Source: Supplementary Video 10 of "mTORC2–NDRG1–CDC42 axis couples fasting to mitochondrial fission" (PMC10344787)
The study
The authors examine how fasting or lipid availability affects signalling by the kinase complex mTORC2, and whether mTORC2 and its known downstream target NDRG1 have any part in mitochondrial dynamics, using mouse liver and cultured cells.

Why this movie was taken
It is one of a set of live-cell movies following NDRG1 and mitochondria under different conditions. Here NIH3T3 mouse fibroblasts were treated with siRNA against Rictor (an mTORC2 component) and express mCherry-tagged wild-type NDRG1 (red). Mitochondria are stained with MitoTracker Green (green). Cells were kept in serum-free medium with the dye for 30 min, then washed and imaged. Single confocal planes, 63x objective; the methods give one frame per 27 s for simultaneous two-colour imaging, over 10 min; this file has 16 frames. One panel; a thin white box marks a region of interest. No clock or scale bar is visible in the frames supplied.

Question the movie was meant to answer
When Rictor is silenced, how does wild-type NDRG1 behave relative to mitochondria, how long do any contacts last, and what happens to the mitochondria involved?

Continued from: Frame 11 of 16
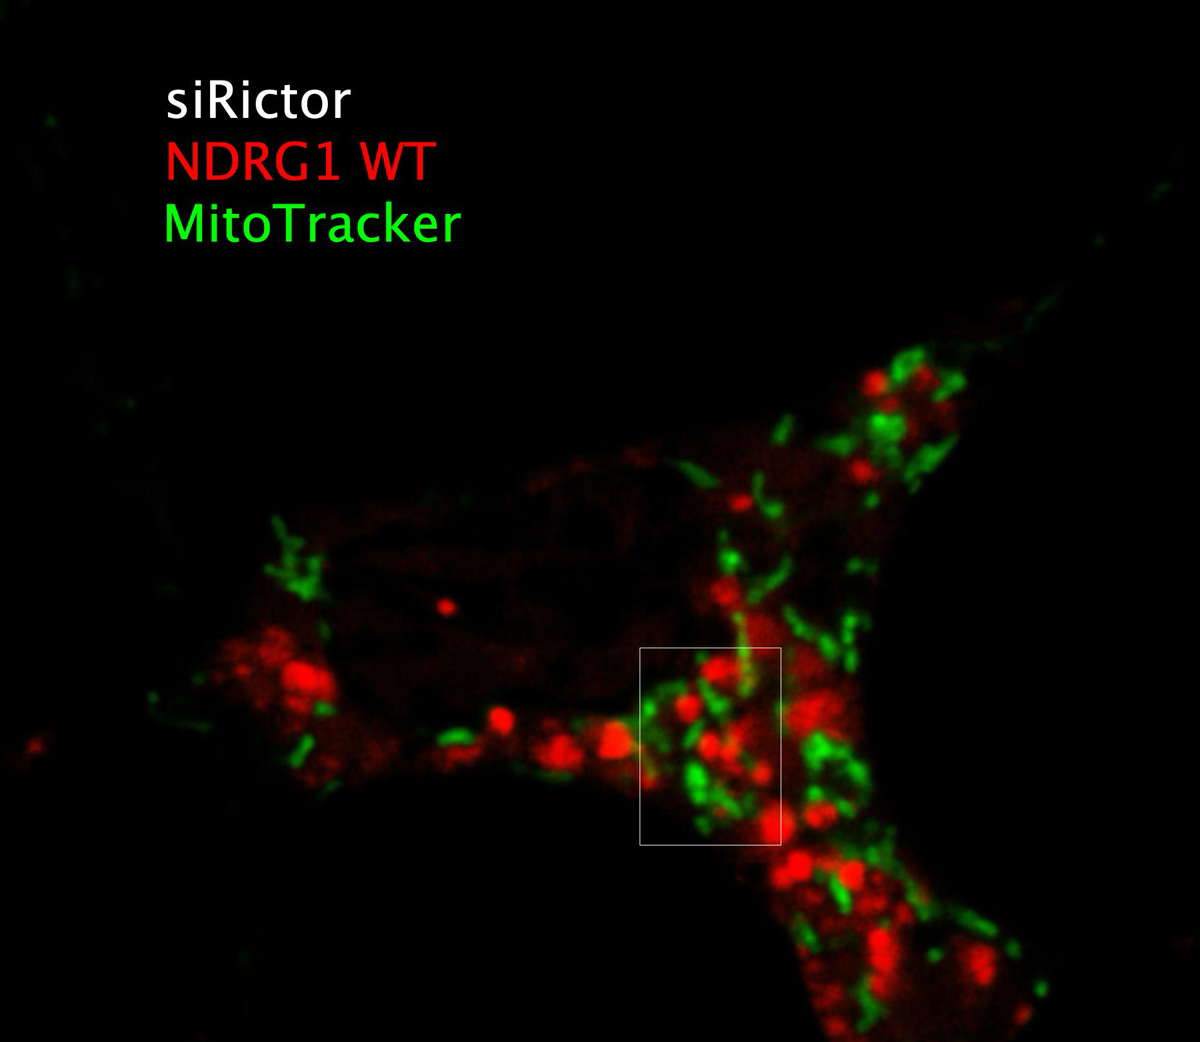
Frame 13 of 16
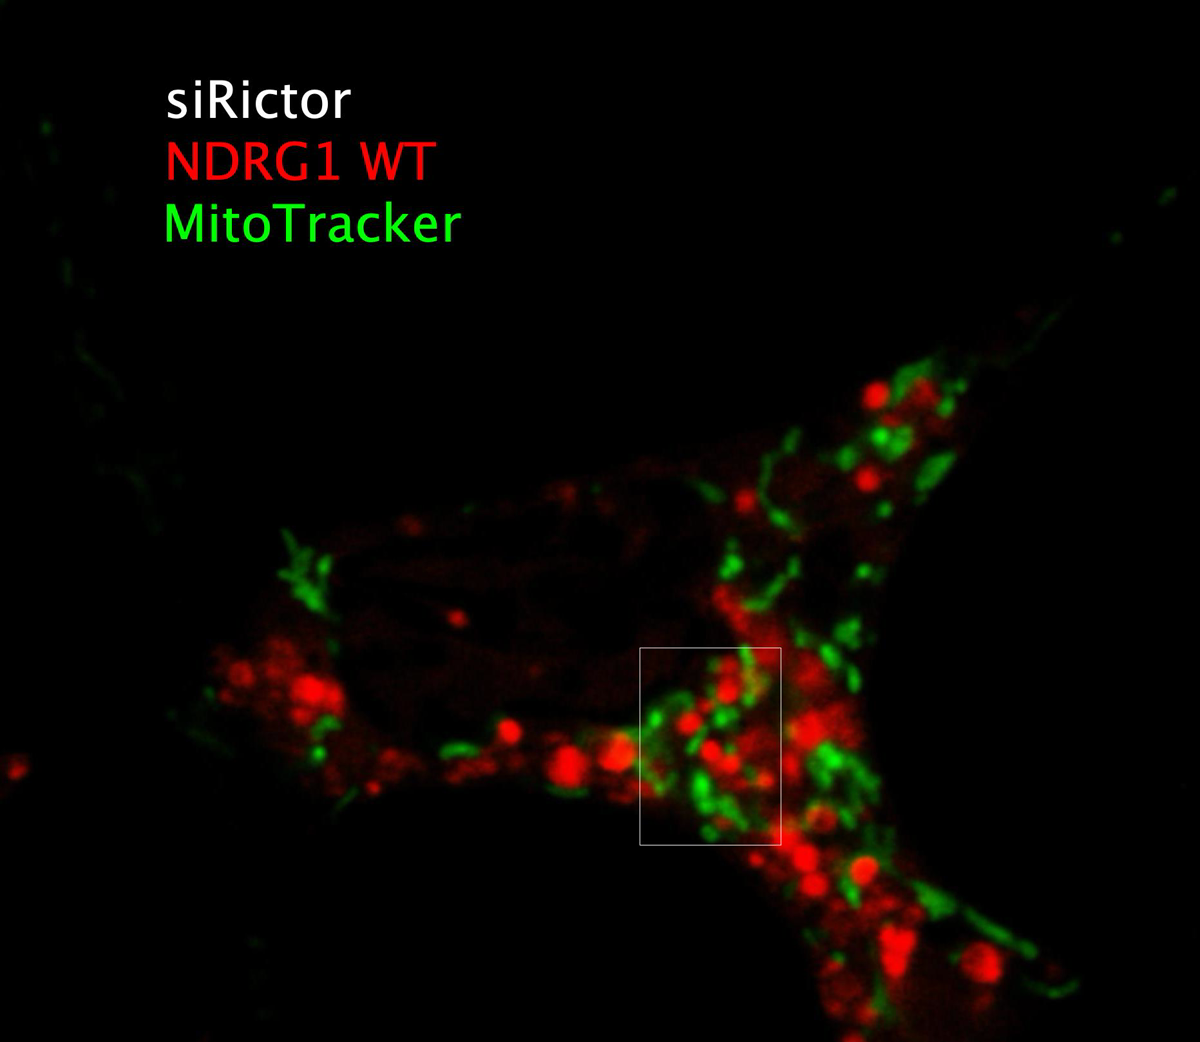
Mitochondria realign in two places without clearly fusing. At the outer edge of the lower process, the two stout mitochondria lie nearly end to end along one line, but a narrow gap remains between them; the bead at the outer tip rejoins its segment, so its brief separation was either a dip out of the plane or a break followed by refusion. In the upper process, short pieces beside an NDRG1 body give way to one long curved tubule, by fusion or by tilting into view. The inner tubule of the lower process does not rejoin: its two halves stay on either side of the gap beside the large NDRG1 body.

Near the concave edge, the chain separates into short pieces and the loop collapses into a compact tangle, so that chain was probably only aligned neighbours. At the top of the box, the slender tubule shortens into a stubby profile still overlapping NDRG1, with no visible cut, so it probably slid or tilted. The large NDRG1 body at the lower corner of the box has faded to a diffuse patch, while the central vesicles keep their places.

The small NDRG1 body below the tangle, which had shown a dark middle on and off since the start, now looks like a complete ring, which fits NDRG1 on a vesicle's limiting membrane.

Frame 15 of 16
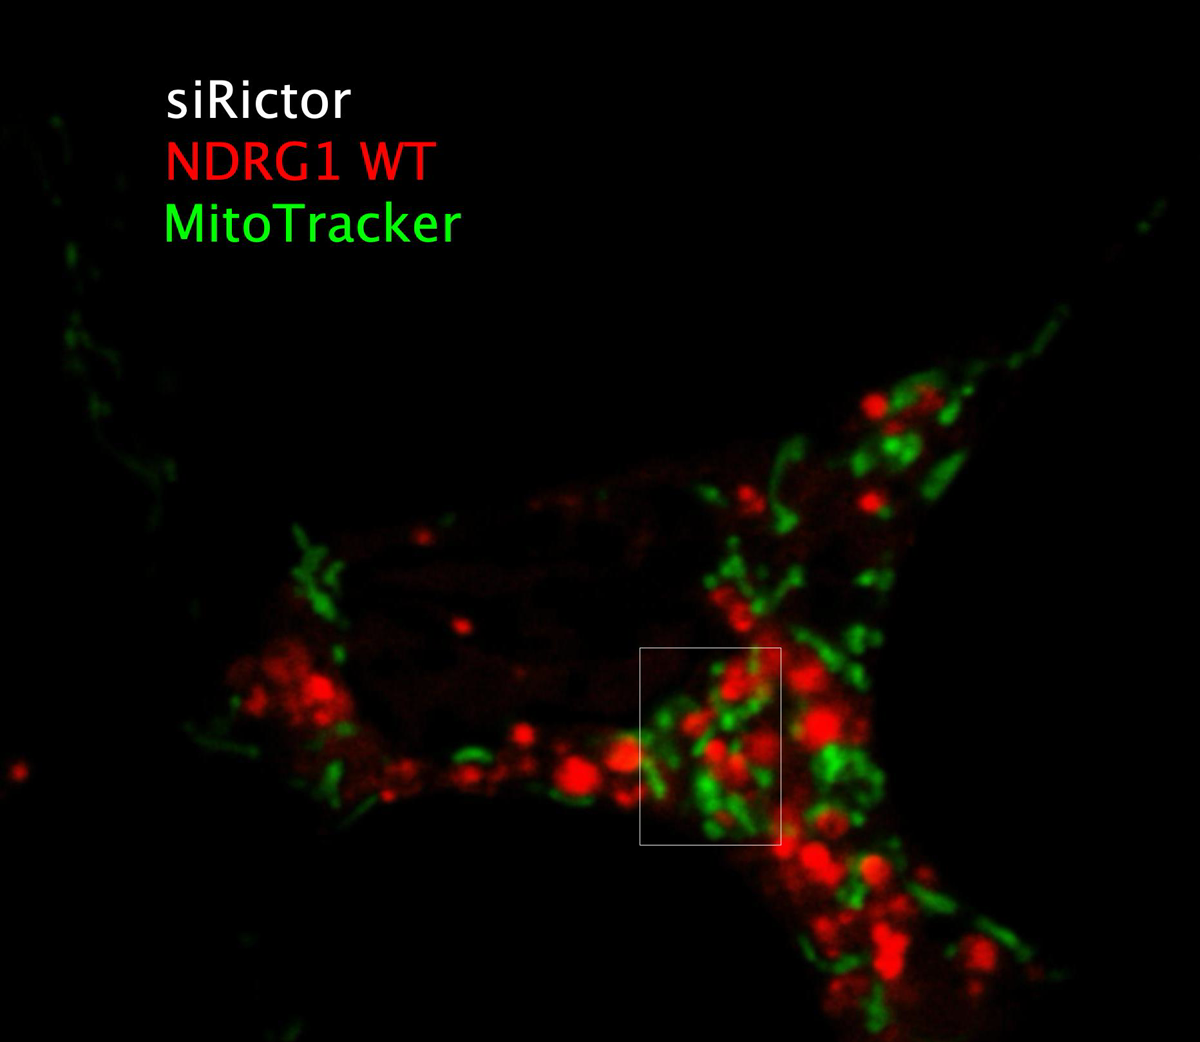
The central NDRG1 vesicles remain among the same boxed mitochondria almost to the end of the recording, while the mitochondria keep rearranging without a traceable cut. Below the central NDRG1 cluster, short mitochondrial profiles now curl around a small NDRG1 body, and a rod sharpens beside the double-labelled body at the box's edge. The slender profile at the top of the box fades, but its NDRG1 neighbours stay, consistent with it sliding out of the plane. The lower-process body that had lost its MitoTracker overlap begins to regain it beside a neighbouring mitochondrion.

In the lower process, the gap between the two outer mitochondria widens again after narrowing, which fits two abutting mitochondria moving past each other. The inner tubule's halves are still apart. The tangle near the concave edge reopens into a ring, so its "collapse" was probably tilting. Tubules in the upper process and a neighbouring cell brighten together, hinting at a small focus shift that could mimic joining; it has not restored the inner tubule, which slightly favours a real break there.

The ring-like NDRG1 body keeps its dark centre, strengthening the limiting-membrane reading. Prolonged contact is clear; tethering is not, since crowding could also sustain it.

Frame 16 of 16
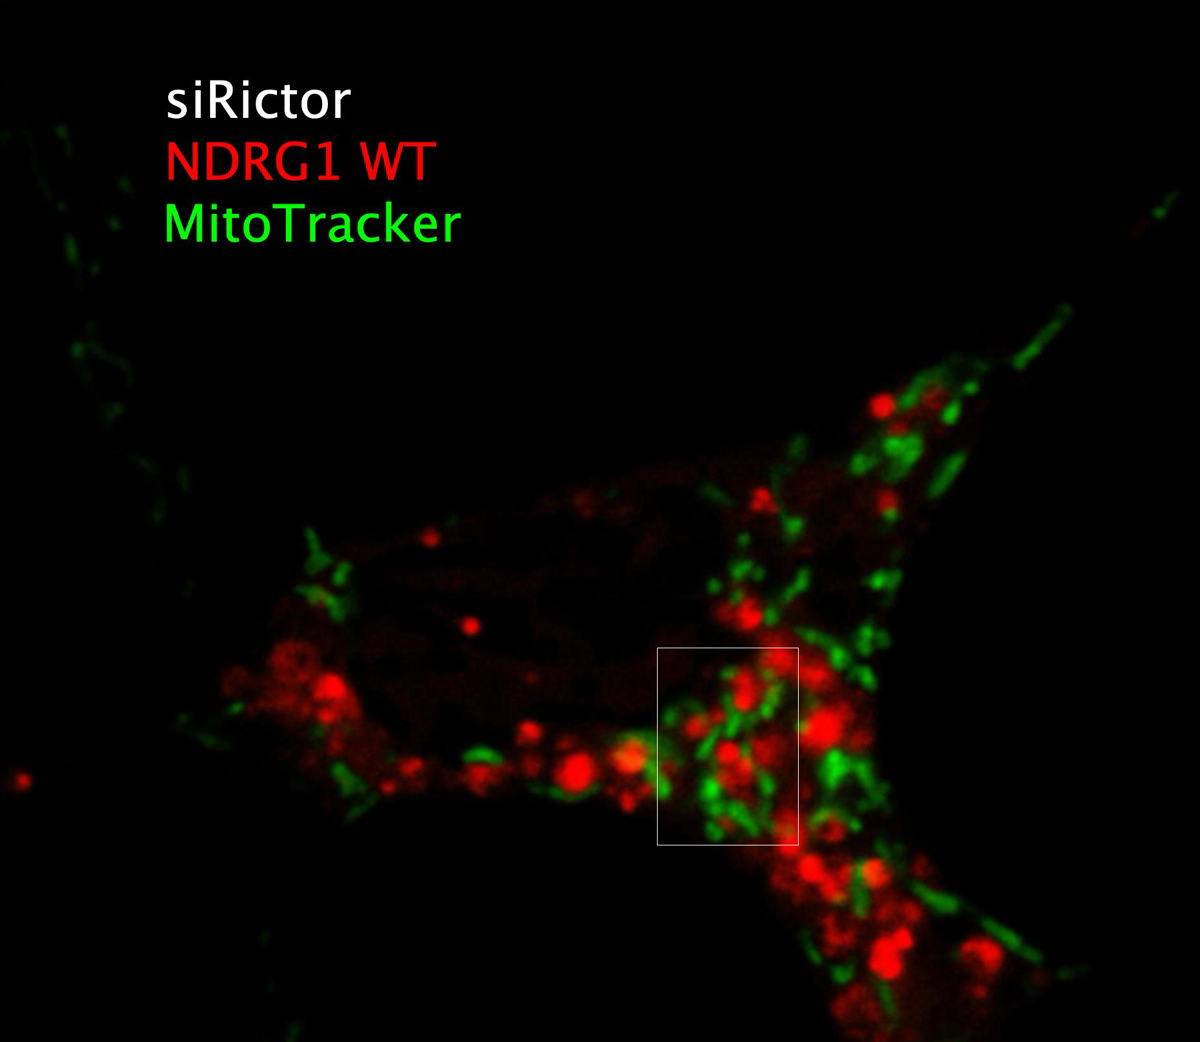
The central NDRG1 vesicles end the recording still packed among the same boxed mitochondria, and I see no traceable cut in the box. Mitochondria still cup the small NDRG1 body below the central cluster. MitoTracker now forms a hazy collar around the double-labelled body at the box's edge, and its overlap roughly doubles within one frame; the lower-process body also gains more overlap. Dye fading inside a lysosome would not reverse like this, so mitochondria sliding over or under these bodies now looks the better explanation.

An NDRG1 body in the cluster on the far side of the nucleus shows a dark centre, and the large outer one in the lower process is crescent-shaped again, as it was at the start. This supports NDRG1 lying on the membrane of large vesicles whose profile changes as they turn through the plane. The ring near the concave edge opens into an arch, and the curved tubule in the upper process dims along its middle, leaving its ends; neither shows a constriction, so tilting remains likely. The outer pair in the lower process stay separate, and so do the halves of the inner tubule.

With Rictor silenced, several NDRG1–mitochondrion contacts therefore last minutes, and one tubule beside an NDRG1 body has probably divided. Whether silencing prolongs contacts or makes division rarer needs the control movies.

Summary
In this Rictor-silenced NIH3T3 fibroblast, NDRG1 sits on rounded, slow-moving compartments, probably endosomes or lysosomes, packed among mitochondria that rearrange somewhat more than they do. Times below assume 27 s per frame, about 6 min 45 s in all; if the 16 frames span 10 min, they stretch by roughly half.

At the start, short mitochondria crowd the perinuclear cytoplasm and longer tubules occupy the processes. From 54 s (frame 3), a tubule passing a large NDRG1 body in the lower process thins to a thread; by 2 min 42 s (frame 7) it has parted, and the halves stay apart to the end. By 1 min 48 s (frame 5), mitochondria beneath the central boxed NDRG1 cluster form a near-continuous arc, and others gather near the concave edge. By 3 min 36 s (frame 9), that cluster has loosened into vesicles, a mitochondrial loop has formed, and two overlapping mitochondria at the outer edge of the lower process have begun to slide apart. By 5 min 24 s (frame 13), large NDRG1 bodies above and at the corner of the box have faded, while the central vesicles still neighbour boxed mitochondria. The organelles shift together as the cell moves, and the focus drifts, so movement through the plane can mimic fission and fusion.

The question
This movie answers partly. With Rictor silenced, wild-type NDRG1 bodies remain beside or overlapping mitochondria for minutes; the central boxed relationships span the recording, so their full duration is unknown. Individual mitochondrial partners cannot all be followed, and crowding could sustain proximity without a tether.

Most mitochondria in these contacts bend, regroup, align and slide away without a visible cut. The best division candidate is the inner tubule of the lower process (frames 2–7): its thinnest stretch, alongside a large NDRG1 body, falls from about 45% to about 12% of the signal of its dimmer end, then to background-like levels for the last ten frames. A link out of focus is not excluded, and adjacency does not show that NDRG1 caused the break. The gap at the outer edge is weaker evidence, because those mitochondria began as two overlapping profiles. Contact without division is not in itself abnormal: in HeLa cells only 3 of 100 ER–lysosome–mitochondrion contacts ended in fission (PMC8429648).

In one control-siRNA cell and one untreated cell expressing the same NDRG1, similar rounded NDRG1 bodies also keep mitochondrial neighbours for many frames, and a mitochondrial link beside one disappears in each. Such contacts are therefore not peculiar to Rictor silencing. Whether silencing prolongs them or reduces fission cannot be judged from single cells.

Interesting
1. Some NDRG1 bodies show dark centres or crescents, from the first frame in the lower process and beside the box, and most clearly as a ring from frame 12. NDRG1 may coat the membrane of large endosomes or lysosomes, whose profile changes as they turn through the plane. Their presence from the start argues against swelling during the recording. Confidence is moderate for membrane location. Test with RAB and LAMP1 markers, z-stacks and endogenously tagged NDRG1.

2. One perinuclear NDRG1 body keeps some MitoTracker overlap throughout, while equally bright bodies lack it, arguing against general bleed-through. The overlap falls by more than half in mid-recording and doubles in the last frame, and a second such body loses and later regains most of its overlap. A mitochondrion sliding over or under each body explains this best; contained mitochondrial material remains possible for the perinuclear one. Test with single-colour controls, mt-Keima and correlative electron microscopy.

3. A small NDRG1 body lies within the nuclear outline, faint in the first frames, clear from frame 5, brightest from about frame 8, and drifts the same way as the cell. A second, fainter one lies nearby. They may be vesicles above or below the nucleus, or held in a nuclear groove; the brightening probably reflects the drift in focus. Confidence in persistence is fairly high, in the groove low. Test with z-stacks and a nuclear-envelope marker.

